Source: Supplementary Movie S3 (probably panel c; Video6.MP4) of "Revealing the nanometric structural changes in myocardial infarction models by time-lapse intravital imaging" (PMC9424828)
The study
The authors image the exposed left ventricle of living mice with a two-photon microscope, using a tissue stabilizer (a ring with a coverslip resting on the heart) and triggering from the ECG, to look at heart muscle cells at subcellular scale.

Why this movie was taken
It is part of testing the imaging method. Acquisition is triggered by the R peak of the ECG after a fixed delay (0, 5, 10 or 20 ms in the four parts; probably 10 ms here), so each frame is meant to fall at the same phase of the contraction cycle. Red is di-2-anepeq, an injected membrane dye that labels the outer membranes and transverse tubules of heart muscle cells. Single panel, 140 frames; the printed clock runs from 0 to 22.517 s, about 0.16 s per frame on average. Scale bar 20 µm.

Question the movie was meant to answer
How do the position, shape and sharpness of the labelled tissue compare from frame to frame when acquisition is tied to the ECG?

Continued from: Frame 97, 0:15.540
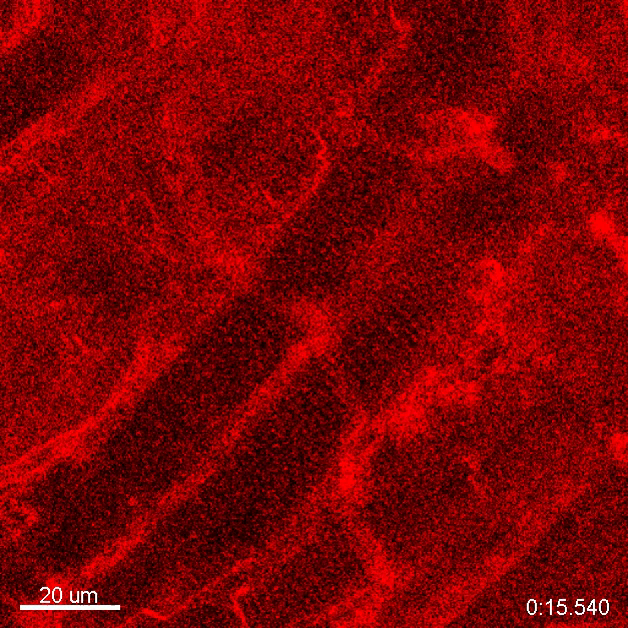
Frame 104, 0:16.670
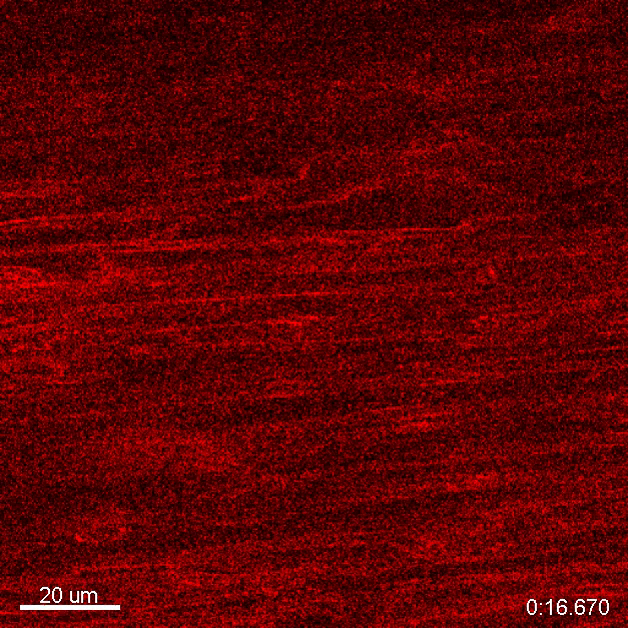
The ventricular wall rocks reversibly for about a second, then is displaced abruptly for a fourth time, almost exactly when projected. The end of one cell border jumps about 21 µm by 15.700 s, comes back about 16 µm by 16.030 s, jumps 22 µm again by 16.189 s, then swings back about 17 µm at 16.510 s, within 2 µm of its start. These are two complete cycles of about 0.49 s, three beats each, as ventilation would produce. The branching strand, probably a vessel, keeps its spacing from that border when the wall returns, so the tissue moves without obvious lasting deformation.

By 16.670 s, di-2-anepeq signal drops by about 30% and cell outlines give way to shallow, parallel streaks, much as at 3.231. More structure survives than at 7.921 or 12.298, so the wall is probably sweeping sideways while changing depth. The last two blackout onsets are each about 4.37 s after the one before, strengthening a recurring push, perhaps a slow deep breath. Its source and the contractile state during it remain unresolved.

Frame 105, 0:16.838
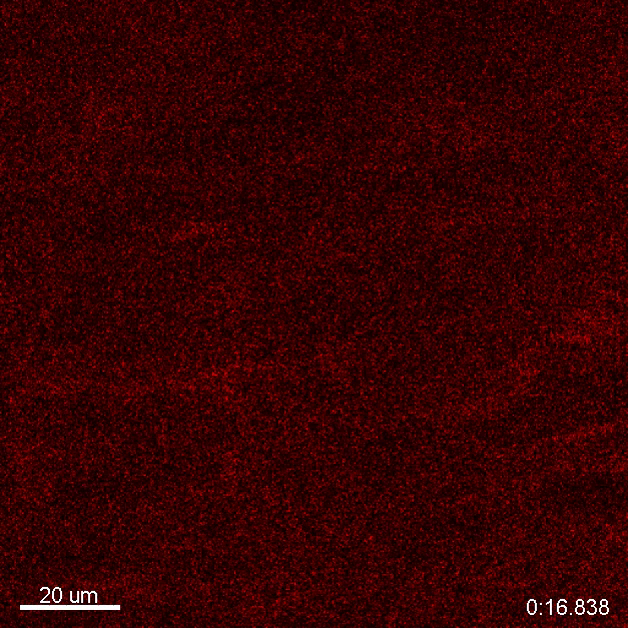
The ventricular wall has now moved almost completely out of the focal plane. Di-2-anepeq signal falls across the whole field, and the streaked membranes of the last beat vanish. Brightening recovers only grain, a few diffuse patches and faint oblique bands toward one side, probably defocused tissue, which suggests that side lies slightly nearer focus.

Streaks followed by near-darkness repeat the first excursion at 3.231 and 3.394, whereas the second and third were darkest on their first disrupted trigger. The same push is probably sampled at different points by the heartbeat, early enough here to catch the wall still sweeping.

The darkest beats now come 4.4 to 4.5 s apart across four events. This steadiness fits a slow deep breath or gasp, or a periodic deep inflation if the mouse is ventilated, better than irregular beats, though a periodic trigger fault remains possible. Contractile state is unreadable, and return to focus is not yet seen.

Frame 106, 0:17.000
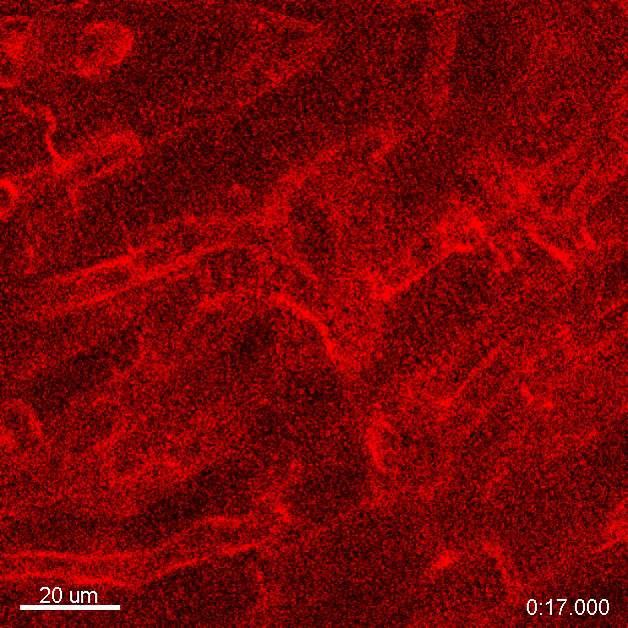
The ventricular wall swings back into the imaged layer within one beat of near-darkness, completing a fourth reversible excursion. Di-2-anepeq again outlines oblique cell borders, dim interiors and double-edged strands 5–8 µm wide, probably capillaries. Streaks, darkness, then partial recovery on three successive triggers repeat the sequence at 3.231–3.550. This supports a stereotyped push outlasting one beat, such as a deep breath or inflation, and makes a lasting slip or dye loss untenable.

The wall has probably not settled, since many edges are soft and T-tubule banding is not clearly resolved. Mid-field, one curved membrane slopes opposite to its neighbours at the same scan height. A uniform sideways lurch would skew them alike, so real branching, a cell end or a tilted, changing depth must contribute here.

Rings up to about 11 µm across resemble those at 12.630, perhaps vessels cut crosswise. Short comb-like steps could be intercalated discs, but none can be matched to earlier ones, so shortening remains unreadable.

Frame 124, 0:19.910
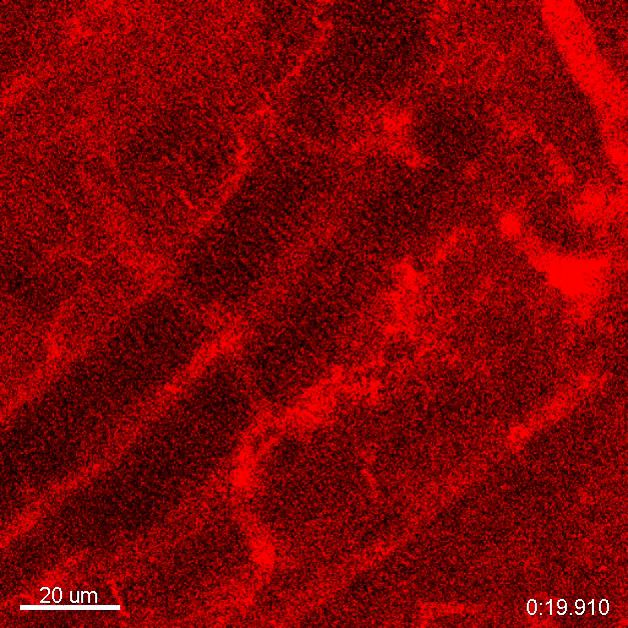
The ventricular wall settles for a fourth time: its underlying slide nearly stops, but it goes on rocking, and its cardiomyocytes keep their arrangement. From 17.171 s di-2-anepeq again resolves the jagged probable intercalated discs seen in earlier recoveries, with T-tubule banding. Compared at half-second intervals from 17.473 s, the dye-rich body, perhaps a vessel or connective tissue, moves about 21, 10, 5, 3 and 2 µm. From 18.460 s it stays about 35 µm from the end of a neighbouring border, and T-tubule bands stay near 1.9 µm, so the tissue slides together without obvious shortening. Such slowing after each push fits viscoelastic recovery of muscle and matrix under the stabilizer. On the beats between, sideways swings reach roughly 10–15 µm every third beat by the end of the interval, a cadence that would suit ventilation.

At 17.981 s separate borders kink at the same scan height, then straighten. That image came about 18 ms late relative to its neighbours, so it probably caught the wall already moving.

Settling also continues in depth: the jagged discs and double edges fade, while a curved strand around a dim cell profile becomes distinct. The next displacement is due near 21 s.

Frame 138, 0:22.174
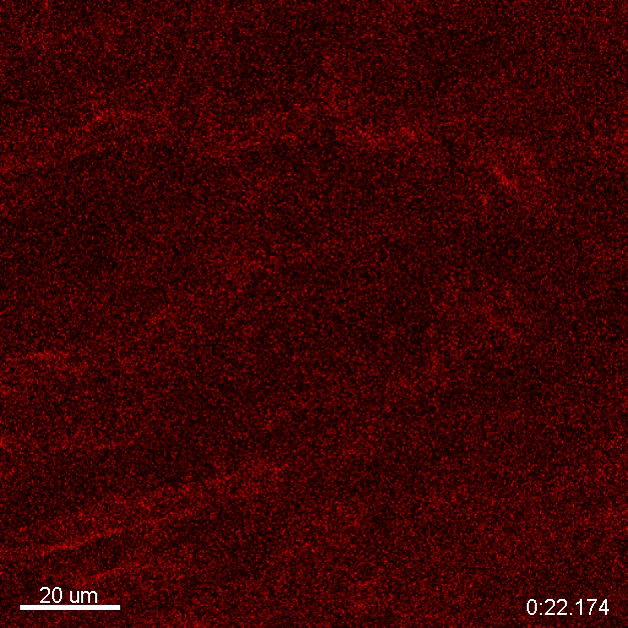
The ventricular wall is displaced a fifth time, but later than I projected. Until then it keeps rocking: dye-rich tissue jumps about 22–25 µm between 20.713 and 21.051 s and is back near its 19.910 position by 21.370, then swings about 18 µm out and 22 µm back over the next two beats.

At 21.203 s, almost exactly when the next displacement was due, the depth changes abruptly without any blackout. Within one beat T-tubule banding weakens, overall signal rises about a tenth, and di-2-anepeq outlines a branching strand about 7 µm wide crossing the cardiomyocytes, probably a capillary in a neighbouring layer. This plane then persists.

At 22.014 s the wall is caught sweeping past: cell outlines are drawn into sharp, nearly parallel streaks while signal stays high, as at 3.231 and 16.670. By 22.174 the signal collapses to faint, shallow bands, so the wall has probably moved out of focus again. This is about 5.3 s after the last darkest beat, against 4.4–4.5 s before. My near-fixed rhythm was therefore probably too strict; spontaneous deep breaths or gasps now look likelier than strictly timed inflation or a periodic trigger fault. Contractile state cannot be read in the streaks or the dark.

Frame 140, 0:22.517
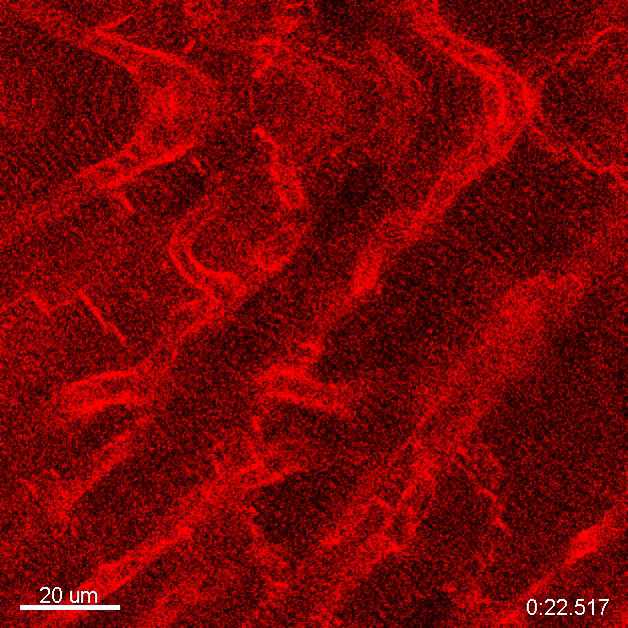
The ventricular wall returns to the imaged layer over two beats, completing a fifth reversible excursion. At 22.346 s di-2-anepeq shows only blurred, shallow-sloping borders and ring-like profiles, so the wall is probably still moving or off depth. By 22.517 s, cell borders, thin stepped lines that are probably intercalated discs and T-tubule stripes about 1.9 µm apart are distinct. The arrangement resembles that at 3.720 and 17.171 s, so the wall again comes back through the same part of the muscle.

Three well-separated borders or strands bend the same way at similar scan heights, as at 12.630. The wall therefore probably reversed sideways mid-scan; the cells had not buckled. A double-edged hook about 5 µm wide curves opposite to its neighbour, so it is probably a real capillary loop.

The excursion's later timing still favours spontaneous deep breaths or gasps, though no respiratory trace confirms this. Across the movie, ECG gating often gives sharp cells whose T-tubule spacing varies by only a few percent, but their position and depth still shift, with a half-second rocking that could be ventilation and slower resettling of the tissue. Shortening smaller than that spread remains unresolved.

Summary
Cardiomyocytes in the living left ventricle shorten with each beat, while breathing can also push the wall. Di-2-anepeq outlines their sarcolemma, T-tubules and probable intercalated discs and capillaries. At about 0.16 s per frame, the movie probably samples one beat per frame. Between disturbances the cells kept their arrangement, and T-tubule bands stayed 1.9 µm apart, within a few percent. The wall nevertheless rocked sideways, by up to about 20 µm, on roughly every third beat (near 0.49 s), slid slowly and drifted in depth.

Five brief disturbances smeared or abolished the labelled structure: 3.231–3.394, 7.921–8.088, 12.298–12.466, 16.670–16.838 and 22.014–22.346 s. Their darkest frames came 4.4–4.5 s apart, then 5.3 s. Each time recognisable tissue returned within one or two beats, and the recoveries passed through much the same cells, so the wall probably moved reversibly, largely in depth. Slow deep breaths or gasps are the likeliest cause, but no respiratory trace is shown. Slowing movement after each disturbance suggests viscoelastic settling of muscle and matrix under the stabilizer.

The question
The movie answers this partly. Cell shape and sharpness often repeat well: at 0.000, 6.471 and 12.130 s, probable discs and T-tubule banding are visible, and the constant band spacing excludes beat-to-beat shortening of more than about 5% in sharp frames. Position repeats poorly, since the same tissue rocks and slides by up to tens of micrometres and changes depth. Sharpness fails around the five disturbances, as at 3.394 and 16.670 s. Shape within a frame also depends on timing: frames arriving about 10–18 ms late relative to their neighbours, such as 9.390 and 17.981 s, have steeper or kinked borders, probably because the wall was already moving. The rocking does not follow this timing. ECG triggering therefore probably fixes cardiac phase well but not perfectly, without fixing wall position. The movie cannot show whether 10 ms beats other delays or confirm the delay.

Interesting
1. Slow disturbances recur every 4.4–5.3 s, alongside rocking near 0.49 s. Two other gated recordings in the series show similar brief blackouts, roughly 4–6 s apart, so the push is not peculiar to this delay. Two respiratory components, such as ventilation plus spontaneous deep breaths, could coexist. I am confident that the push and the rocking recur, less sure of their sources; in another ventilated preparation, inflation moved the wall mainly in depth [PMC6079295]. Recording airway pressure, ECG and trigger pulses together, then briefly pausing ventilation, would separate breathing from arrhythmia or trigger fault.

2. After each disturbance, the wall slides in shrinking steps beneath the rocking, most clearly from 17.5 to 19.9 s. This could reflect viscoelasticity of muscle and collagen, slip beneath the coverslip or a slowly withdrawn push. Confidence is high for slowing, low for mechanism. Imposing controlled displacements, varying ring pressure and tracking beads on both tissue and ring could distinguish these.

3. Small dark gaps inside a double-edged strand at 7.761 s could be red cells in a capillary, so perfusion might be readable beside each cardiomyocyte. Confidence is low. A plasma dye plus labelled red cells, with fast line scans during breath-holds, would test this and whether stabilizer pressure slows flow.

